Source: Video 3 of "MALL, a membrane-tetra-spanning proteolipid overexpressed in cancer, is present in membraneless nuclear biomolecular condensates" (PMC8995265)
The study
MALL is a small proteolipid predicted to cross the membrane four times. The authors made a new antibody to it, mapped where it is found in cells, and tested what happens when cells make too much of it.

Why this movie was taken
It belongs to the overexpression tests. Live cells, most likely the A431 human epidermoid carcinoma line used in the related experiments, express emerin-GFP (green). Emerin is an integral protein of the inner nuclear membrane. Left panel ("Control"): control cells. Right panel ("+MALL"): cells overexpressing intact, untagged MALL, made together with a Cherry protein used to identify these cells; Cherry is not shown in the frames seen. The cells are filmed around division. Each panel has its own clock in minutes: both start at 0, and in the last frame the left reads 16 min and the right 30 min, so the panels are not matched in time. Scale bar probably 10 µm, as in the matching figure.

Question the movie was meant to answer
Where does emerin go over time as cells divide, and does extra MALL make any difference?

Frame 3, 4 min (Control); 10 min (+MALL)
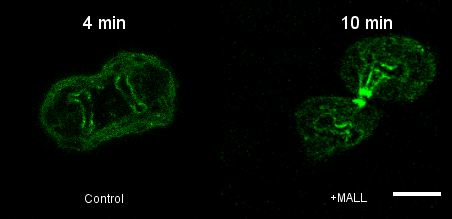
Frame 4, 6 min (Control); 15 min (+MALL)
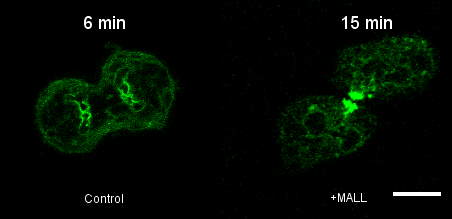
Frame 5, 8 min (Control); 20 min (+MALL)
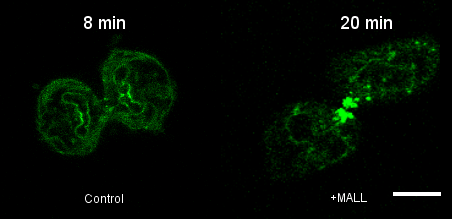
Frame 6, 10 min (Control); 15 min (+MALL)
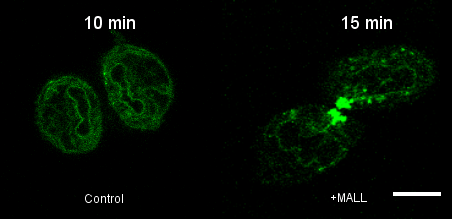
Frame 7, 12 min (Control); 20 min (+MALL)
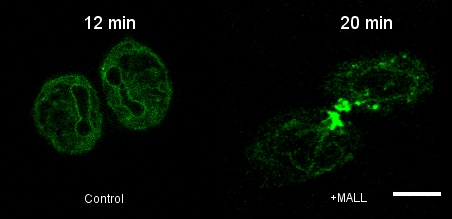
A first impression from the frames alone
A paired emerin pool appears at the bridge within one frame interval and persists to the end. Frames: no bright body lies between the daughters in frame 2. In frame 3 two saturated masses flank a narrow dark gap, and they remain through frame 9, becoming lobed. The control shows only weak spots at its neck (frame 5) and no masses once the daughters separate. Established: emerin normally drains from ER to chromatin at this stage. Inference: excess MALL may cluster or hold emerin-bearing membrane on both sides of the midbody. The sudden appearance suggests either rapid gathering or a mass previously out of plane. One cell per condition.

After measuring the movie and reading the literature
Emerin clumps at bridge: real, already reported
In the one filmed cell making extra MALL, two bright clumps of the nuclear-membrane protein emerin appear either side of the gap between the two daughter cells and stay in all seven remaining frames; the authors already report and show this same cell.

The cause cannot be tested with this material. There is one emerin-GFP cell per condition, no midbody or ER marker, and no Cherry-only control described.

What is seen is clear. After division emerin normally moves from the endoplasmic reticulum onto chromosomes to build the new envelope. The control cell does this: emerin marks the chromosome masses around frame 4, spreads into smooth rims, and leaves only weak spots at the neck in frame 5. In the +MALL cell no bright body lies between the daughters in frame 2. In frame 3 two saturated bodies sit 2.4 µm apart across a darker gap, and a pair is found in 7 of 7 frames to the end. In a smoothed mask they merge in frames 8 and 9, and their area rises then falls. Because they are saturated while the cell dims, growth cannot be measured. The clock repeats labels on different images, and a mass out of plane in frame 2 is possible.

With another protein, the DNA-binding partner BAF, 1 of 1 +MALL cell has a body between the daughters in 11 of 11 frames from frame 4, and its control does not. It begins as one merged bilobed body and separates later, so the pairing is weaker than for emerin.

The finding is not new. The paper states that emerin 'remained accumulated at the ends of the intercellular bridge', citing Video 3, and Fig. 6E shows this same cell with arrowheads. The first reader's inference, that excess MALL holds emerin membrane at the bridge, is close to the authors' view. Support is partial. Fixed transfected cells have more emerin aggregates, but these were not counted by position. The one count of bridges, BAF-connected cells, is about 11% against 7%, with overlapping error bars and no significance mark. MALL aggregates do not overlap BAF.

One alternative deserves a control. The constructs were electroporated. Cytoplasmic plasmid DNA is known to be bound by BAF and wrapped in membrane with emerin and Lap2β, the coat being lost by metaphase. Those are the proteins disturbed here, and the emerin counts compare transfected with untransfected cells. Against it, DNA dye shows nothing obvious in the BAF bodies. I give it about one in five to one in four; it is inference from the literature.

Verdict: a real event in one cell, echoed by BAF in one other, already reported and illustrated by the authors. MALL as its cause remains unproven.

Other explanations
1) Transfected plasmid DNA as the seed, about 25%. Test needed: Cherry-only plasmid or labelled plasmid; not available. For: DNA constructs were electroporated. Cytoplasmic plasmid gathers emerin, Lap2β and ER membrane and BAF, and its emerin coat is lost by metaphase. Emerin counts compare transfected with untransfected cells. Against: no obvious SiR-DNA in the BAF bodies, though a small plasmid cluster could be missed; bridge position is not described in the passages read; the emerin-GFP cells may be a stable line or may carry plasmid in the control too (not stated).
2) Chromatin bridge coated by BAF and emerin, about 10%. Test: DNA dye in the emerin cell; not available. For: the paper calls them unresolved cytokinetic bridges and Fig. 7F shows BAF strands linking nuclei. Against: no visible SiR-DNA in the BAF bodies; lobed bodies with a dark gap, not a strand.
3) Membrane trapped by the furrow, or cell-to-cell variation unrelated to MALL, about 5-10%. With one cell per condition, variation cannot be tested, and Fig. 7C keeps it open for bridges.
4) Mass out of plane in frame 2: about 30% as the reason for suddenness; does not explain persistence. Not exclusive of the others.
5) Display or splice artefact: under 3%. Saturation and repeated labels are real, but frames are distinct and Fig. 6E shows the same feature.

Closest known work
Nearest: PMC8995265 (source, opened) reports the same observation, in the same cell, with much the same reading. Left as new: only the pair spacing, onset frame, saturation and clock caveats; nothing biological.
PMC8776997 (Haraguchi 2022, opened in part): transfected plasmid puncta carry emerin, lose it by metaphase, and at telophase are found wrapped in envelope-like membrane. Same proteins and phase; differs in small puncta near chromosomes and no MALL.
PMC10559310 (exclusome, opened in part): plasmid DNA, after polymer transfection or electroporation, sits in cytoplasmic envelopes with Emerin and Lap2β. Differs: no bridge pair described in the passages read.
PMC11835388 and PMC10353892 (abstracts only, not opened): Ankle2/PP2A control of BAF and emerin in Drosophila.

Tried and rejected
Splice or duplicated frames: rejected, frames 1-9 all differ despite repeated clock labels. Saturation as the cause: rejected, though it prevents quantifying growth. Steady growth: not established. Conservation of in-plane emerin between frames 2 and 3: inconclusive. Clean numeric reading of the control neck: failed, window overlaps the rim, replaced by viewing. My earlier statement that Video 4 shows a pair from frame 4 is corrected: one merged bilobed body then, two separable parts from frame 5-6. Nine literature searches found no other report of emerin at the bridge under MALL; open-access titles and abstracts only.

